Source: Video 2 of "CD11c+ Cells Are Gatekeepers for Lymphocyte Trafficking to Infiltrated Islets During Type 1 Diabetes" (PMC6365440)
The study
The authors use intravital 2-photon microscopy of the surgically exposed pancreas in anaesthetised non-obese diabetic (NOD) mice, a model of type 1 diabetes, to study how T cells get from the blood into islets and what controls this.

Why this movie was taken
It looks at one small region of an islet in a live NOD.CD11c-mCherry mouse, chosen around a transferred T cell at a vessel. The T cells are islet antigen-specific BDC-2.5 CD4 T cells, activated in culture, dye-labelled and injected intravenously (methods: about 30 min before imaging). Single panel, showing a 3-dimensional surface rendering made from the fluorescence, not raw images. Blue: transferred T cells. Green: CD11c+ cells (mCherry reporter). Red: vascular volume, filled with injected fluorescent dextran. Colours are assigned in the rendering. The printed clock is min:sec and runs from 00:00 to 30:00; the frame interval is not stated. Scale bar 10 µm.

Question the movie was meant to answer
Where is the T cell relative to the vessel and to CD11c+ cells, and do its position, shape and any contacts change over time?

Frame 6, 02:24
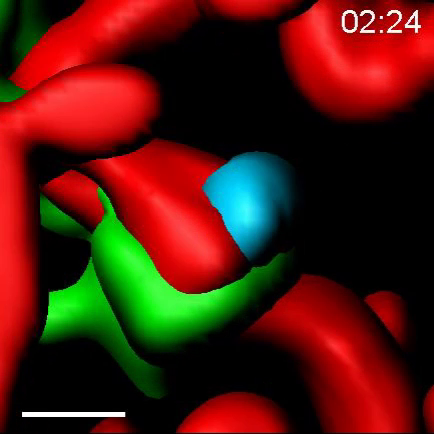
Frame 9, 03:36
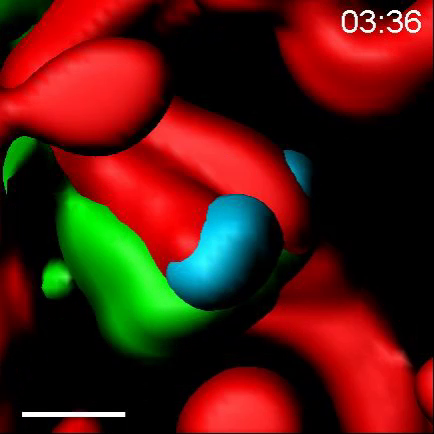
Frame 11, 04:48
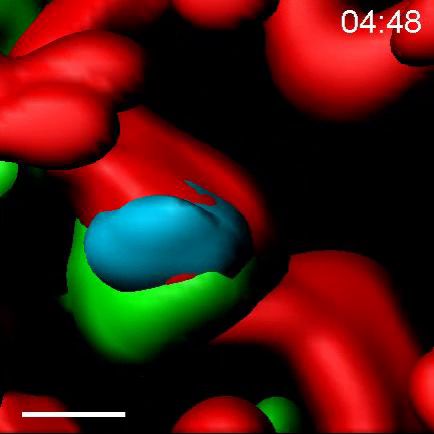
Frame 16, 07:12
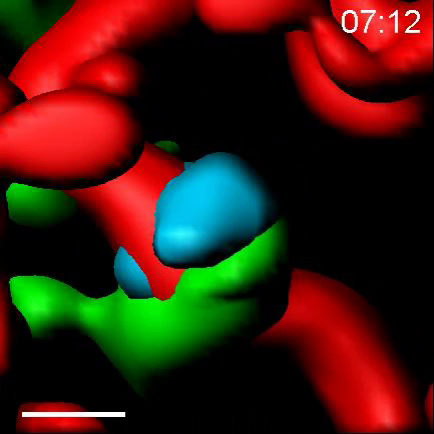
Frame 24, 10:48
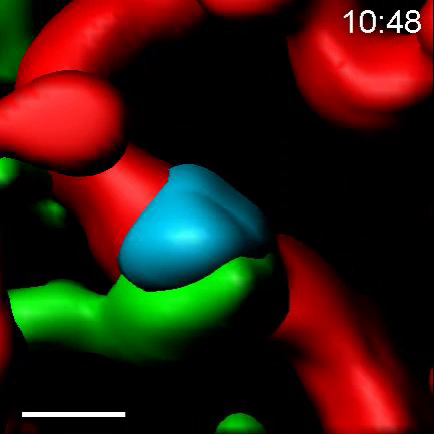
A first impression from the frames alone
The vessels return to nearly the same pose while the T cell is in a different place, giving a built-in control for drift and depth. Seen: some time points look closely alike in their vessels. At 04:48, 12:00 and 20:24 two stacked vessel lobes lie upstream of the column. At 02:24, 13:12, 15:36 and 19:12 the same long side vessel is in view. Within the first set the T cell lies long over the CD11c+ cup, then compact in the gap, then bilobed toward the far end. Within the second set it is in the gap, over the CD11c+ body, in the gap, then over the body again. Inference: tissue motion and depth shifts alone should return the T cell to the same place when the vessels return, so much of the shuttling is probably the cell's own displacement. This is stronger evidence than frame-to-frame drift subtraction. Only one volume appears about every 72 s and the cell reverses on nearly that scale, so its real path and speed are undersampled.

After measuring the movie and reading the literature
Matched vessel views do not settle T-cell shuttling
In one live mouse islet movie, the visible part of a T cell lodged at a small vessel lies 5–14 µm apart in 8 of 9 pairs of views said to show the vessels in the same pose, but this drawn-surface movie cannot show whether the whole cell moved or a different part of it was exposed; a test less affected by hiding finds only about 1.5–4 µm.

The deciding test, 3D registration of raw stacks with hidden cell volume included, cannot be run: only an opaque surface rendering exists. My own attempt to show that hiding explains the jumps failed its control. What follows concerns one T-cell object in one movie.

The idea was that vessels return to the same pose, so a passively carried T cell should return with them. The movie has 26 volumes at 72 s. The two-lobe views (04:48, 12:00, 20:24) match well, ranks 4, 45 and 48 of 325 pairs. The side-vessel views match less well, ranks 28–185, and worse near the cell. In 8 of 9 claimed pairs the exposed T-cell centre differs by more than 5 µm, up to 13.9, while vessel landmarks are off by 0.3–3.6 µm. The observation is therefore there, most securely in 3 pairs.

Whether the cell itself moved is less clear. It sits among surfaces that may cover it. In the gap as little as 30–56 µm² is exposed; over the CD11c+ body, about 100–120; area and position are tightly linked (rho −0.78). A centroid of the exposed part can jump without the cell moving.

A measure less sensitive to hiding asks how far the cell reaches into space that is empty in the partner view. It does so by 1.6–4.0 µm in 6 of 9 claimed pairs, more than the vessel column; the other 3 pairs go the other way. Among the best vessel matches the T cell exceeds the column in 14 of 16. But the CD11c surface exceeds the T cell in 15 of those 16, so local surface change is not special to the T cell.

Across all views vessel pose fails to predict T position (rho −0.10) though it predicts CD11c position (−0.36). Within gap-side or body-side views, pose does predict it. This suits either a cell switching between two sites, each carried by tissue, or exposure alternating between two ends of one cell. I slightly favour a lodged, shape-changing cell with a few µm of local movement and inflated jumps (48%) over true 8–14 µm shuttling (32%).

The paper calls the cell arrested and shows three times when it is near the gap. T-cell crawling in vessels at such speeds or faster is known in kidney and spinal cord. The undersampling caution is fair: steps reverse about as often as chance. Matched poses are a useful check here, but I did not find them stronger than proper drift correction.

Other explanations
1. Real whole-cell shuttling between two sites over 8–14 µm (about 32%). For: pooled over all 26 views pose does not predict T position (rho −0.10, p 0.29), while it predicts CD11c position (−0.36, p 0.002); yet within gap-side or body-side views it does. That pattern fits a cell carried by tissue at each site and switching between them. At 13:12 and 24:00 a blob of whole-cell size (97, 82 µm²) is at the body while the gap shows red. About 4.6 µm/min is ordinary. Against: empty-space test finds at most 4 µm in the claimed pairs; the same pattern could arise if exposure switches between two ends.
2. Tissue motion, depth shift or stack distortion alone (about 12%). For: a volume can take up to 72 s; islet protocol voxels about 1 × 1 × 3 µm; side-vessel matches are loose; CD11c surface changes as much. Against: T exceeds column in 14 of 16 best pairs; 04:48/20:24.
3. Two T cells exposed in turn (about 8%). For: separated blobs in several views. Against: total exposed area never exceeds 121 µm²; the paper calls it one cell.
4. Dextran refilling a lumen the cell left: gap red 86–100% at 13:12, 20:24, 24:00, but over 21 views red filling does not track T position (rho −0.28, p 0.21). Not supported.

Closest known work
Nearest: PMC5821889 (opened in part): effector CD4 T cells in kidney glomerular capillaries are static or crawl at about 9 µm/min, dwell about 13 min, and contact MHCII+ cells. Same: intraluminal T-cell movement beside an antigen-presenting cell. Differs: organ; intravascular monocytes. Left as new, if real: confined back-and-forth movement of one islet T cell called arrested.
PMC6365440 (source, opened in part): same cell, called arrested, no shuttling analysis.
PMC5387098 (opened in part): spinal cord vessels; crawling at 8–15 µm/min with and against flow, distinguished from arrest.
PMC3009738 (opened in part): pancreas two-photon; breathing artefact and drift corrected before tracking; no pose matching.
PMC7187339 (opened in part): review; non-rigid registration can cancel or create local changes.
PMC5778106 (opened in part): pancreas CD4 T cells, islet mean about 3.5 µm/min, arrest below 3 µm/min; not analysed in the lumen in passages read.
Eight searches of an open subset found no recurring-pose control for an intravascular islet T cell; weak evidence of absence.

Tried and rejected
1. Exposure-dependence as proof of occlusion. At area cuts of 80, 90 and 95 µm² pose predicts T position (rho −0.35, −0.44, −0.55) and random subsets rarely do so (0.4%), but cuts of 60–75 are not significant, and the least-exposed 15 views give −0.44, high-x views −0.35 to −0.76. The 10 least-exposed views give −0.03. The effect comes with any subset from one end of the position range, so I dropped the causal claim.
2. Far-field vessels predicting T x by leave-one-out: R² −0.03, but positive controls reached only 0.20–0.22 and one failed; uninformative.
3. Dextran refill: p 0.21.
4. Fraction of T over empty background: CD11c scores higher (medians 0.148, 0.085).
5. Step reversals 14 of 24, near the chance two thirds; lag-1 autocorrelation 0.32: no rhythm shown.
6. Dark ovals on the cell at 19:12 and 20:24: clipping, hole or shading, unresolved.

